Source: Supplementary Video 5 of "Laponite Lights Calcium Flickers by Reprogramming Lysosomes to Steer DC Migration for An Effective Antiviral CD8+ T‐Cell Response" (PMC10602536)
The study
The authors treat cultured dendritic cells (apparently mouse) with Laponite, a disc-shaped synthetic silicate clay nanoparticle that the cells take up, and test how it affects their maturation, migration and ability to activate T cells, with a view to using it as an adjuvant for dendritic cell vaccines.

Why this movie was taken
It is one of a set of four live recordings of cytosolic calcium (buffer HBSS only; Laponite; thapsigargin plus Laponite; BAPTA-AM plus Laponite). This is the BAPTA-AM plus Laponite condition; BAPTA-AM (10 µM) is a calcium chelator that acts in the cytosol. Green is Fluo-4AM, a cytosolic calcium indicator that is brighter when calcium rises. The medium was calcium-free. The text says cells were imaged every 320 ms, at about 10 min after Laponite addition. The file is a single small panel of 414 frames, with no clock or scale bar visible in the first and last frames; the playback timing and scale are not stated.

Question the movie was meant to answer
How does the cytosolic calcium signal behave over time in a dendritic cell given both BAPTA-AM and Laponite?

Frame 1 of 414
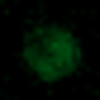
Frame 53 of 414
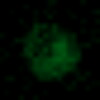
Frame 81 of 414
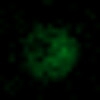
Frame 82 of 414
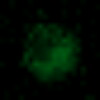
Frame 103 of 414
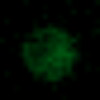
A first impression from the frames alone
No cell-wide calcium event for about 132 s under BAPTA plus Laponite. In all sampled frames Fluo-4 stays in one low range, with no wave, step or oscillation. The notes' whole-cell trace never rises more than about 8% above a slow decline. By the same notes, the Laponite-only companion spikes about threefold every 12 to 31 s, and the thapsigargin plus Laponite companion still spikes to about 1.7 times rest. Several spikes would be expected here if the cell kept that rhythm. Established: BAPTA binds cytosolic calcium fast and interrupts calcium-induced release, but does not close stores. Inference: buffering keeps local release from becoming regenerative, or it damps the feedback of calcium on IP3 production and IP3 receptors, so that the oscillator stops instead of being hidden. Stores that never released, and ordinary differences between cells, would look the same.

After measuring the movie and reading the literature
Calcium chelator silences clay-induced calcium flashes
One dendritic cell given a calcium-absorbing drug plus clay nanoparticles showed no cell-wide calcium flash in 414 frames (about 132 s), while one cell given clay alone flashed about every 18 s; the paper already reports this as its control.

Laponite makes dendritic cells flash with cytosolic calcium. The finding is that a cell also given BAPTA-AM stays quiet. In the one BAPTA movie, one cell, that is true: 0 spikes in 414 frames. Its Fluo-4 signal drifts down about 5%, and after averaging never rises more than 1.2% above the start.

What is missing comes first. I found no ionophore endpoint, no calcium recording with BAPTA alone and no store sensor, so mechanism is untested.

The silence itself is well measured. The same detector finds seven spikes in the Laponite cell, six with thapsigargin plus Laponite and none in buffer. Spikes injected into the BAPTA trace are found every time at 8% of baseline and in 79-84% of trials at 5%. Buffering might slow a spike, so I tried ones three and six times longer; these are found in 98-100% at 5%. About seven spikes were due. The buffer cell is a weaker negative, since it fades 34% and would miss many 8% spikes. Small local release would also be missed.

The best explanation is that added buffer greatly reduces global transients. One silent cell could be chance, because 15.7% of Laponite cells do not flash (from 84.3% of 153). The authors' counts argue otherwise: about 3% of 141 BAPTA cells flash, read by eye. Suppression is incomplete, however. Their BAPTA amplitudes average about 0.2, above buffer alone, and one reaches about 1. This flat cell is the quiet end of the group, and its resting brightness is not lowered.

The reader's mechanism is only partly supported. Feedback on endoplasmic reticulum IP3 receptors fits poorly with flashes that persist after thapsigargin, in one of one movie and about 80% of 130 cells; store depletion was not verified in what I read. The authors favour lysosomes and call the mechanism uncertain. Whether release stops or is absorbed cannot be told.

The result is in the source paper: text, flat trace in Fig 3e, amplitudes in 3c, counts in 3d. Figs S7 and S18 show BAPTA also lowers actin and T-cell contact; 4m, S12 and S15 contain no BAPTA. The nearest outside paper opened shows BAPTA-AM reducing particle-evoked calcium in macrophages and monocytes. Chelators do not always silence: they induced spikes in some brain-clock neurons.

Nothing new remains beyond a detection limit for one cell. Interest is low.

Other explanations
1. Ordinary non-responder: 15.7% of Lap cells do not flash, so 1 silent movie alone is weak evidence; Fig 3d (about 3% of 141 vs 84.3% of 153) argues against it at group level. As the sole account: about 4%.

2. Indicator failure or competition with BAPTA-AM loading. For: no ionophore control found. Against: baseline is as bright as the companions, which shows dye but not responsiveness; BAPTA also lowers F-actin (Fig S7) and T-cell contact (Fig S18), so it has effects beyond the dye. About 9%.

3. Release continues but is absorbed. Compatible with the main explanation, as a sub-mechanism. Small residual amplitudes in Fig 3c lean toward partial absorption in some cells. Not separable here; about 50% given the main explanation.

4. BAPTA blocks uptake or empties stores. No uptake data under BAPTA seen; about 6%.

5. Movie artefact (repeats, saturation, focus): excluded by; the clipped background cannot hide a whole-cell spike because only 0.03% of cell pixels are zero. Below 1%.

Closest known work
PMC10602536 (opened; source): same cells, drug, dye and result. Nothing is left as new in the observation; only the detection limit of this movie is added.
Nearest outside paper, PMC545043 (opened, passages): PM10 particles raise calcium in J774 macrophages and human monocytes and BAPTA-AM reduces it; same control in phagocytes; differs in cell, particle and no single-cell flashes in the passages read.
PMC9669649 (opened, passages): 10-50 nM BAPTA-AM suppressed all calcium waves in dysferlin-null muscle; same principle, different cell and store.
PMC2835761 (opened, passages): BAPTA-AM or fluo-4 induced spikes in about 13-14% of SCN cells; opposite direction.
PMC7972315 (opened, passages): GPN releases calcium from acidic stores; no BAPTA match in the passages returned.
PMC10938921 (opened; no match for BAPTA, Fluo-4 or oscillat): calcium nanoparticles alter DC calcium.
PMC1262770 (opened, passages): BAPTA-AM did not protect macrophage cytoskeleton from ultrafine particles; differs.

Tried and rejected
Peak detection at 25%, 12% and 10% prominence (no BAPTA peaks); matched filter with the Lap spike at 1, 3 and 6 times its duration (noise-like, maximum 1.9-4.1% of F0); block-wise local events (similar to HBSS, insensitive); periodicity (top power 6.9 times median near 7.8 s, not significance-tested); duplicates, saturation and clipping. HBSS was dropped as an equally strong negative because its drift lowers sensitivity. Six literature searches, correcting the 'seven' in my first version, found no closer paper on BAPTA and dendritic-cell oscillations.

